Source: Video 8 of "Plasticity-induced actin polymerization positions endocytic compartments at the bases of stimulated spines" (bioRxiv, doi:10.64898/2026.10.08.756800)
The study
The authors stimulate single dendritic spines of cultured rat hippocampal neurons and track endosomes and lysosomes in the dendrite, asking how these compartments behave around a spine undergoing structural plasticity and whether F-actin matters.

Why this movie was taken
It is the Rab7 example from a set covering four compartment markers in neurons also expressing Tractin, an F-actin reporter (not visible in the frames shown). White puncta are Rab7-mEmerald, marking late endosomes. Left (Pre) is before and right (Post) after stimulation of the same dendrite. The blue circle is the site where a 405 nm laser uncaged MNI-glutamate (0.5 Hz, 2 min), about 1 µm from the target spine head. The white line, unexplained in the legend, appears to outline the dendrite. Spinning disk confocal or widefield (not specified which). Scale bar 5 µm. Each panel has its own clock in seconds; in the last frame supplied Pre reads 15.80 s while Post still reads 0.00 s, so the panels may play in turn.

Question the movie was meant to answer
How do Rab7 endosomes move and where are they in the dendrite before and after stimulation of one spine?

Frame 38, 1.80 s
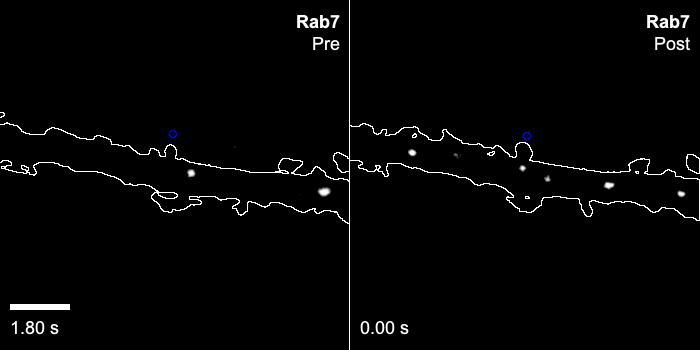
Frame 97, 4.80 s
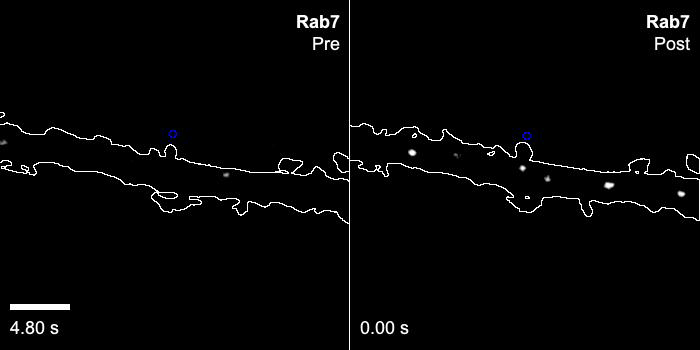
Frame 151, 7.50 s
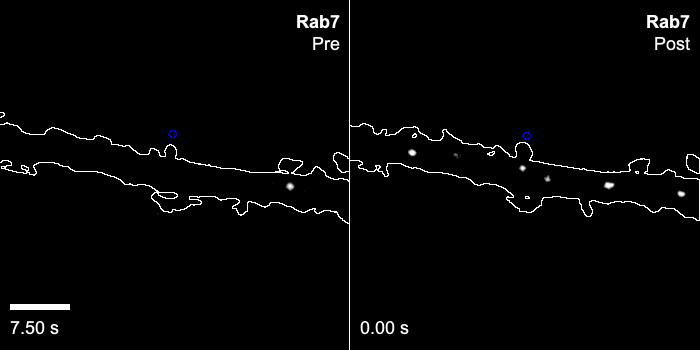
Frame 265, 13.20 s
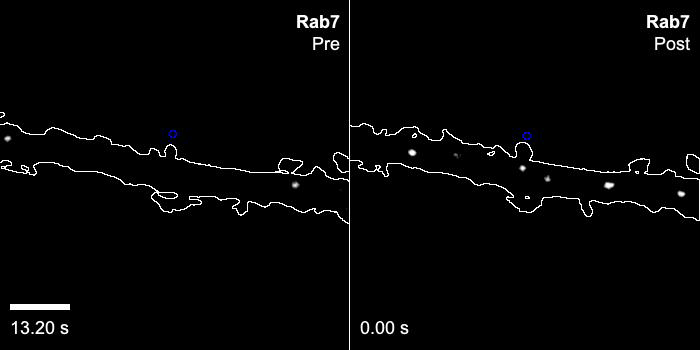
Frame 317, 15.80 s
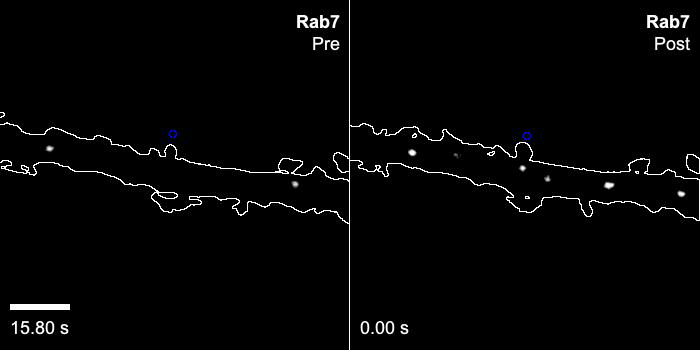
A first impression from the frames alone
After stimulation, late endosomes split by distance: the nearest three are immobile for 20 s and the farthest three run out of view. According to the earlier viewing summarised in the notes, the Rab7 compartments directly beneath the spine, about 2 µm past it and about 5.5 µm before it stay put for the full recording. The one beneath the spine shifts by less than 0.2 µm. Those about 7-13 µm away leave within about 1.2 s. Before stimulation, two endosomes passed the same base, each crossing it within a few tenths of a second. This is consistent with a local arrest zone a few µm wide around a potentiated spine, with transport preserved elsewhere. If calcium-driven actin reaches into the shaft, it could add drag or tether endosomes; that mechanism is inference because actin is not visible. The zone would be wider than the spine base. A baseline stop of over 12 s, n=1, and unrecorded arrivals keep this tentative. The contact sheets supplied here show only the first post image.

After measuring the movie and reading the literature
Late endosomes stall only near the stimulated spine
In one dendrite, after one spine was stimulated, the three Rab7 compartments within about 6 µm of it stayed put for 20 s while three farther out left view within about 1.2 s; the paper's own supplement plots this dendrite and this distance pattern.

What this material cannot test comes first: no latrunculin movie, no Rab7 mock movie and no actin channel was available, so the cause of arrest in these particular endosomes rests on the authors' figures. One half of the reading also came out against: transport farther out is not generally preserved.

After a spine is potentiated, endosomes beneath it stop. Here 3 of 3 Rab7 compartments within 6 µm of the stimulated spine move no more than 0.43 µm in about 20 s, while 3 of 3 farther out leave the field within about 1.2 s. Before stimulation 50 of 53 one-second windows in that near region show movement; afterwards 0 of 565 do. No frames are duplicated, the outlines align, and no compartment rested beforehand under the spine or at the -5.7 µm site. One of the three static compartments creeps by 0.25 µm and dims. One endosome stopped for about 12 s at +10.5 µm before stimulation, so a stop by itself is not evidence of plasticity.

The near arrest repeats in 4 of 4 other stimulated movies; over all five, moving windows within 6 µm fall from 628/1055 to 2/2724. Beyond 6 µm in the four others they fall too, from 387/895 to 189/1667, though each keeps a distal mover. These counts favour static compartments, because movers leave. The one mock movie (Rab4) shows 50/418 before and 75/338 after: no arrest, but a dendrite already mostly static.

The paper already shows all of this. Figure S8 plots this very dendrite: three static tracks inside the region of raised Tractin, moving tracks at or across its ends. By eye that region extends about 9-10 µm each way, wider than the 'few µm' proposed. Figure S2D is the requested distance plot, with recovery by 10-14 µm. Figure S3C shows mock controls, Figure 2D latrunculin A, and Figure S6 retention for 30 minutes.

The nearest earlier work I opened is PMC11326776, where GluA1 vesicles stop near but not far from a stimulated spine; PMC6669925 shows lysosomes stalling at dendritic actin patches. The move to Rab7 endosomes is made by the source paper, so nothing remains as new.

The observation is confirmed. The interpretation is partly supported: local arrest linked to actin, yes; a narrow zone with normal transport elsewhere, no. Barrier against tether, and a threshold edge, remain untested.

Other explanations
1. Chance pausing (about 8% for this movie alone). For: 12 s stop before stimulation; static puncta in the mock movie, where only 50/418 windows near the spine moved before stimulation. Against: 3 of 3 near puncta here, same arrest in 4 of 4 other sLTP movies.
2. 405 nm photodamage (about 3%). Against: mock fractions unchanged in Figure S3C, moving windows 75/338 after mock in Video 6. The mock movie is Rab4, and a different, less mobile dendrite.
3. Frozen display or stuck pixels (under 1%). Against: no duplicate frames, movers in the same panel, sites empty before.
4. Survivor bias: movers leave, so window counts are weighted to static puncta. It inflates the window contrast, most of all beyond 6 µm, but not the first-frame sorting of six puncta, which is itself a small sample.

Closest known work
Nearest opened: PMC11326776 (Wong et al. 2024; passages). Same lab and stimulus: GluA1 vesicles lose active transport in the zone nearest the spine but not in two farther zones; Tractin rises over about 30 µm of shaft. Differs in cargo. The extension to Rab7 endosomes is already made by the source paper, so nothing is left as new here.
PMC6669925 (van Bommel et al. 2019; passages): lysosomes stall at dendritic F-actin patches; latrunculin A mobilises them; myosin Va tethers. Differs: no single-spine plasticity.
PMC10035078 (abstract only): dynein and dendritic late endosomes, no stimulation.
Goo et al. 2017: not opened; cited in checks for lysosomes stalling at stimulated spines.

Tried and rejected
Came out against: distal transport as 'preserved' generally (beyond 6 µm, 387/895 moving windows before and 189/1667 after in Videos 3, 7, 9, 10); the mock movie as a strong control (already mostly static).
Rejected: resting puncta at the base or -5.7 µm before stimulation, frozen frames, misalignment.
Discarded: the Video 9 distances in a check, where outline residue tilted the fitted axis; redone with the outline axis and residue removed. A check output was cut off for Videos 9 and 10; a check replaces it.
Could not run: latrunculin or Rab7 mock movies, Tractin channel, repeats for the same dendrite, imaging during uncaging.

